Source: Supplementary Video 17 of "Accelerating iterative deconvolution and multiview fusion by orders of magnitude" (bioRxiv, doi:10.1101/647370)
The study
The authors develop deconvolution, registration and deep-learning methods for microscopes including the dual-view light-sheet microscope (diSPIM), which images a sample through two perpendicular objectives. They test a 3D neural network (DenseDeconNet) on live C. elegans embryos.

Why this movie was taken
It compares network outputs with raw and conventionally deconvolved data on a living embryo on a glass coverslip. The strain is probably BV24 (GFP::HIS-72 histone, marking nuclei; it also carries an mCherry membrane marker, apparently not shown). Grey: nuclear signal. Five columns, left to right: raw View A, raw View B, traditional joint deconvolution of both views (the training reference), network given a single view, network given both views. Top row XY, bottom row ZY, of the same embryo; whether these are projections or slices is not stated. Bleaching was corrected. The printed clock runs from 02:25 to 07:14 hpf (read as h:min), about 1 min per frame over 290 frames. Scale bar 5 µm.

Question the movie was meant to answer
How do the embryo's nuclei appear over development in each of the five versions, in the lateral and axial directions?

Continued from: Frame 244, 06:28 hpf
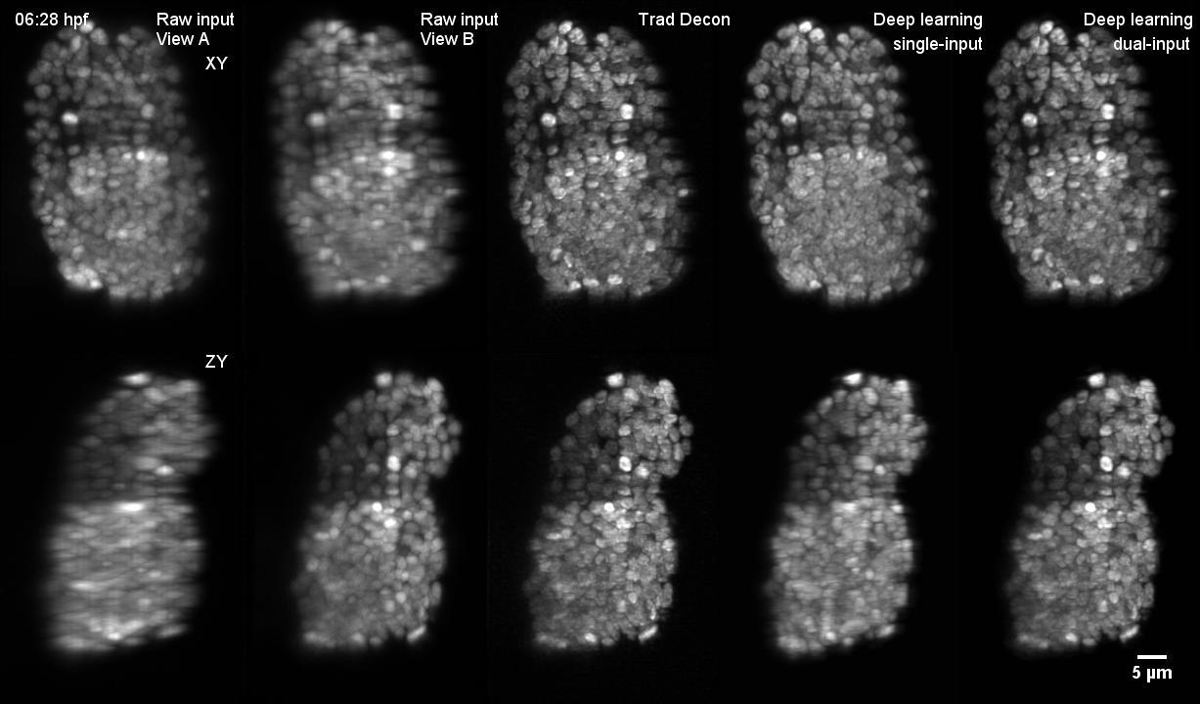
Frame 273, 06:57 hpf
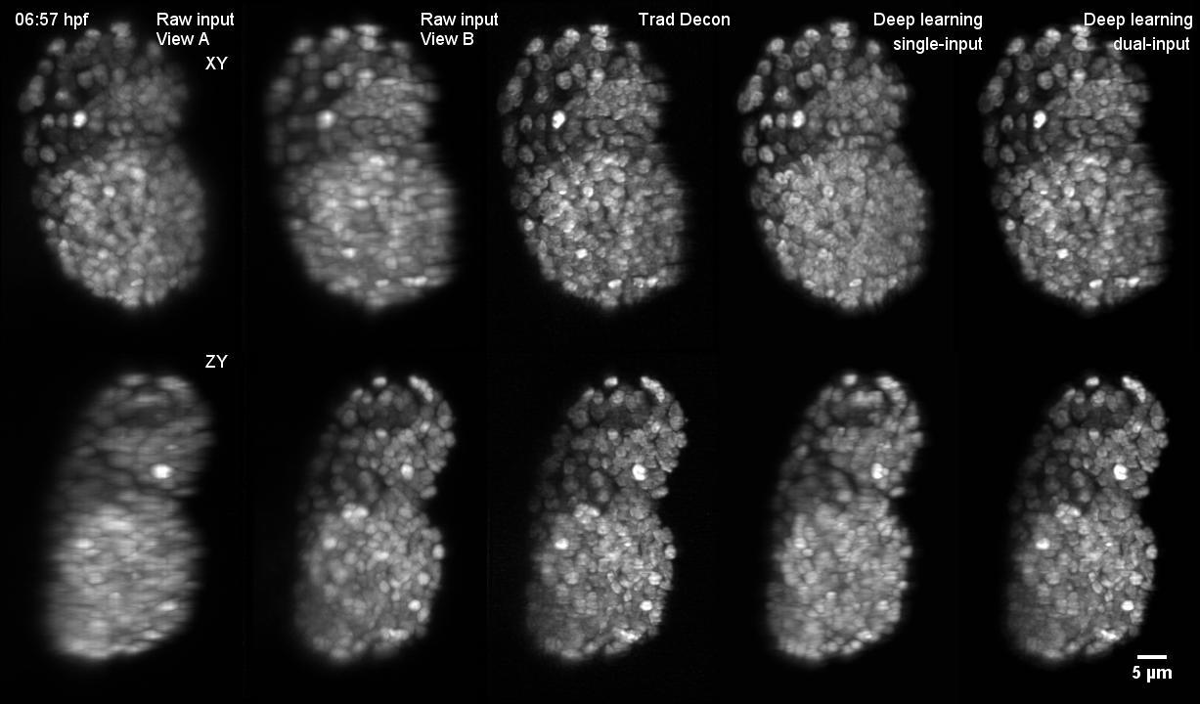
The embryo keeps folding toward roughly the 1.5-fold stage and probably turns around its long axis inside the eggshell. Until about 06:43 the notch shows mainly in ZY, but from 06:47 to 06:57 a cleft opens on one flank in XY while the ZY notch becomes shallower. Surface nuclei also stream sideways across the body, fastest at about 06:50. The animal is therefore turning onto its side rather than straightening. In other work, embryos make such a turn near this stage, before muscle twitching, and epidermal actomyosin drives elongation.

The bright sisters turn with it. Between 06:51 and 06:53 the one on the cleft side moves deeper and dims, while the other rises slightly and brightens, so the single conspicuous body at 06:57 is one sister, not a merged pair. Just before, they are about 10 µm apart in three dimensions against 14 µm at 06:28, so some real approach accompanies the turn, probably as the trunk narrows.

Large, widely spaced nuclei line the trunk's outer curve and small crowded ones its inner side, consistent with stretched dorsal epidermis opposite the ventral bend. No broad mitotic round appears. At 06:57 a compact head nucleus, possibly apoptotic, is clear in View B and dual input but nearly absent with single input.

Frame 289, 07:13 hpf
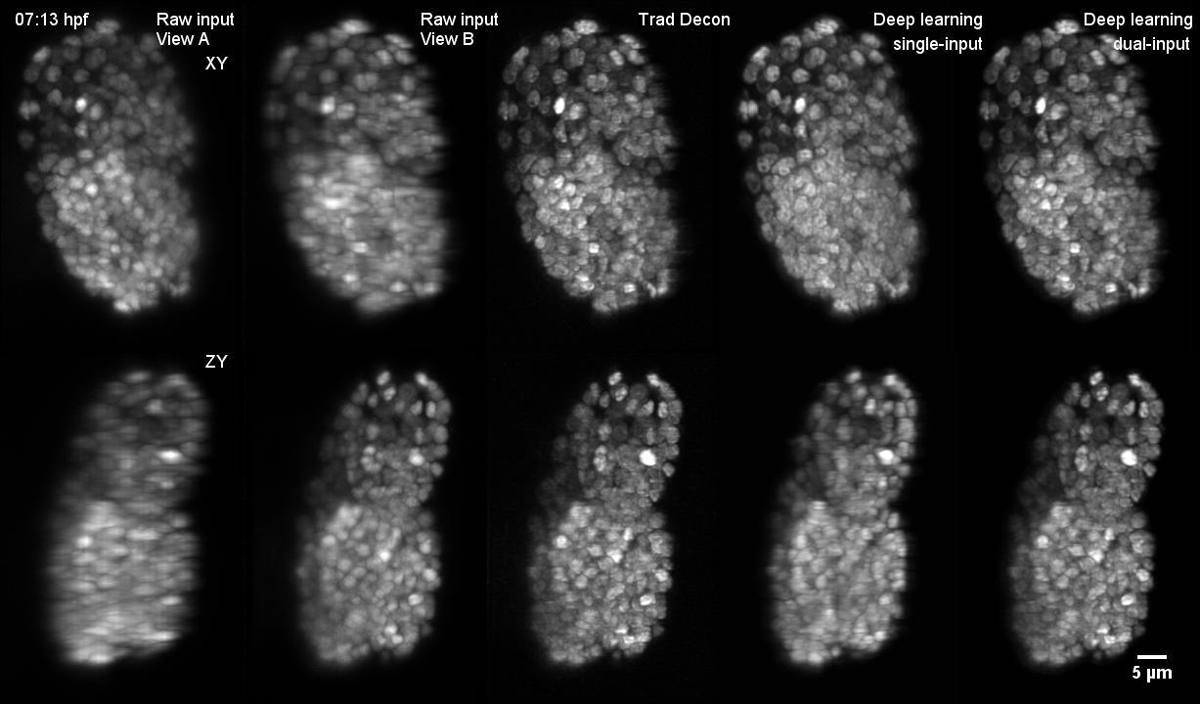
The embryo's turn slows and nearly stops while its body keeps reshaping; no broad mitotic round appears and the outline lengthens by less than 1 µm. Sideways streaming of the surface nuclei fades by about 07:02. The exposed-side notch shallows further in ZY, and by 07:13 the flank cleft in XY is less open too, while the trunk narrows against the head on the far side in ZY. Large, widely spaced nuclei, probably epidermal, now line the trunk's exposed edge. The ventral bend has thus probably turned farther from the exposed surface.

The brightest trunk nucleus is the sister nearer the exposed surface and hardly moves. A dimmer nucleus about 8 µm deeper, visible from about 07:05, lies where its partner should be after the turn. If it is the partner, the line joining the two has tilted from nearly level at 06:28 to about 65–70° from it, so the roll was substantial, not modest. The bright sister's persistence argues against metaphase.

A nucleus-poor spot appears inside the head from about 07:02, possibly forming neuropil or the centre of the pharynx. The compact head nucleus persists but dims, leaving apoptosis plausible; dual input shows it, while single input nearly loses it.

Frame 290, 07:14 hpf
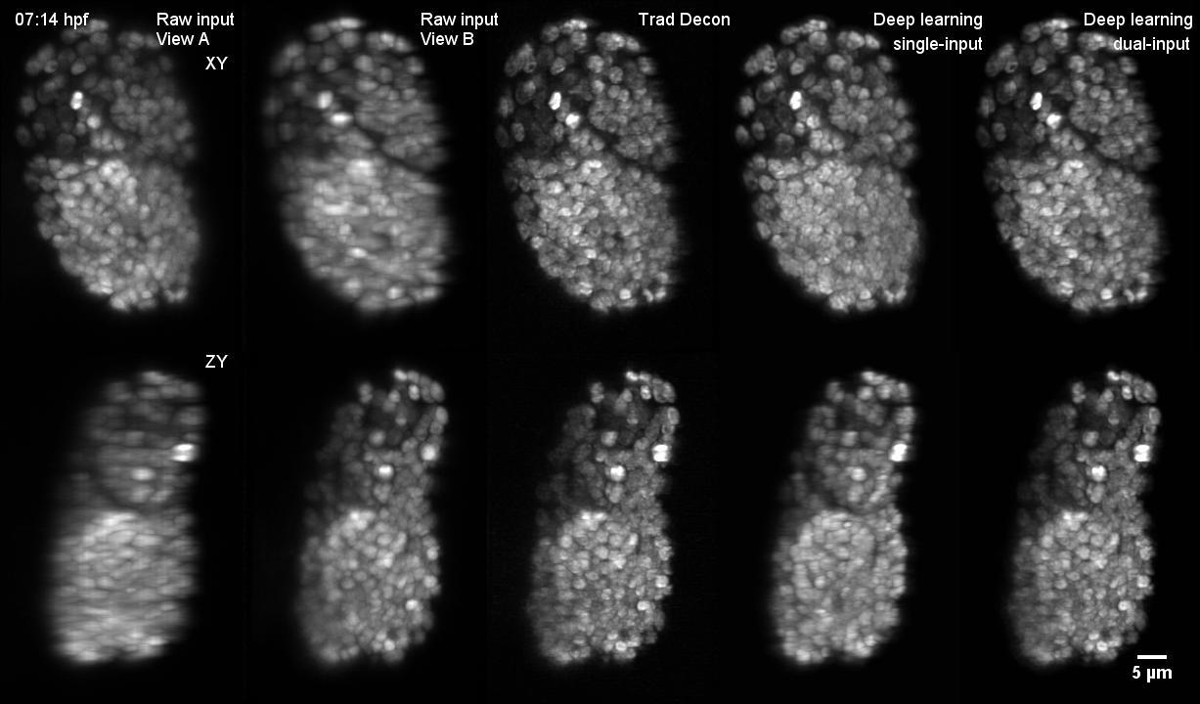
The embryo shifts abruptly within about a minute, after a turn that had taken many minutes. Trunk nuclei move by roughly 1–2 µm, several times more than in any earlier minute, and head nuclei shift too, by about 1 µm. In XY a curved cleft now sharply separates trunk from head. The outer outline barely changes while trunk and head nuclei move by different amounts and in different directions, so stage drift is unlikely; the trunk has probably rolled or flexed against the head, tugging it along.

This speed suits a first body-wall muscle twitch better than slow epidermal squeezing. In other work, the first muscle contraction comes at about 430 minutes after fertilization (PMC9448323), matching 07:14, but muscle is not marked and this last frame cannot show whether the movement reverses.

The brightest trunk nucleus jumps about 2 µm to the exposed edge, and the dimmer nucleus beneath it moves the same way by a similar amount, brightening as it comes nearer the surface. The two stay about 9 µm apart, which supports their being the old pair and shows they never merged. Neither divides visibly. Dual input retains both clearly, while single input weakens the deeper one.

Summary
A C. elegans embryo builds its body by dividing a fixed volume into ever smaller cells, then reshaping them. Histone signal (probably GFP::HIS-72) reports each cell's chromatin state. At 02:25 hpf dozens of large nuclei fill an ovoid. Individual cells condense their chromatin, form a plate, separate sisters and rebuild round nuclei within several minutes.

Broad division rounds peak near 02:43, 03:17 and 04:03, with a less synchronous one around 05:10–05:12. Between them, larger surface cells divide in staggered succession, notably around 02:54–03:04, and large deep cells follow at about 03:06, so timing follows each cell or lineage rather than an embryo-wide trigger. From about 04:12, compact bodies persist for around twenty minutes and vanish without dividing, probably apoptotic nuclei.

From about 05:39 conspicuous division gives way to shape change. The exposed side indents, deepens into a notch by 06:28, and separates a dense half, probably the head, from a looser trunk. The embryo then probably turns inside its eggshell, fastest near 06:50, and shifts abruptly at 07:13–07:14.

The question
The movie answers this clearly in appearance, but only partly as a measure of accuracy. Laterally, View A and all three processed versions separate most nuclei early (02:25, 02:49), while View B is blurred sideways. Axially the raw views reverse: View A smears nuclei and View B resolves them. Single input sharpens View A but merges crowded nuclei and softens mitotic chromatin, nearly losing the dense straggler at 02:49. Dual input closely follows joint deconvolution, keeping plates and ragged chromatin at 03:23, bars at 05:14 and both bright nuclei at 07:14. Crowding widens the gap: in fine detail, dual input matches joint deconvolution almost perfectly throughout (correlation about 0.98–0.99), while single input falls from about 0.86 to 0.76 laterally and 0.75 to 0.65 axially. Joint deconvolution is the training reference, so agreement with it is not independent proof.

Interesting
First, the broad rounds come further apart: about 34, 46 and then 68 minutes. One cohort's cycle may be lengthening before differentiation. The intervals are reasonably secure, but cohort identity is not. Automated lineage tracing with a cell-cycle reporter would test it.

Second, one bright plate at 04:55 divides across the trunk into two bright sisters, about 4 µm apart at 04:57, which then move to about 16 µm apart by 06:00. The turn later hides one behind the other, without merging, and both are distinct again at 07:14. They are probably a left–right pair with unusual histone level or chromatin compaction. I am confident they are sisters, fairly sure the late partner is the same cell, and unsure of their fate. Lineage tracing, a tissue marker and a second histone reporter would help.

Third, trunk nuclei shift by 1–2 µm within about a minute at 07:13–07:14, and head nuclei by about 1 µm, while the outer outline barely changes. This could be a first muscle twitch, and the age fits, but confidence is low because the movie ends there. Second-scale imaging with a muscle marker and calcium sensor, and comparison with paralysed mutants, would separate twitching from passive rolling.

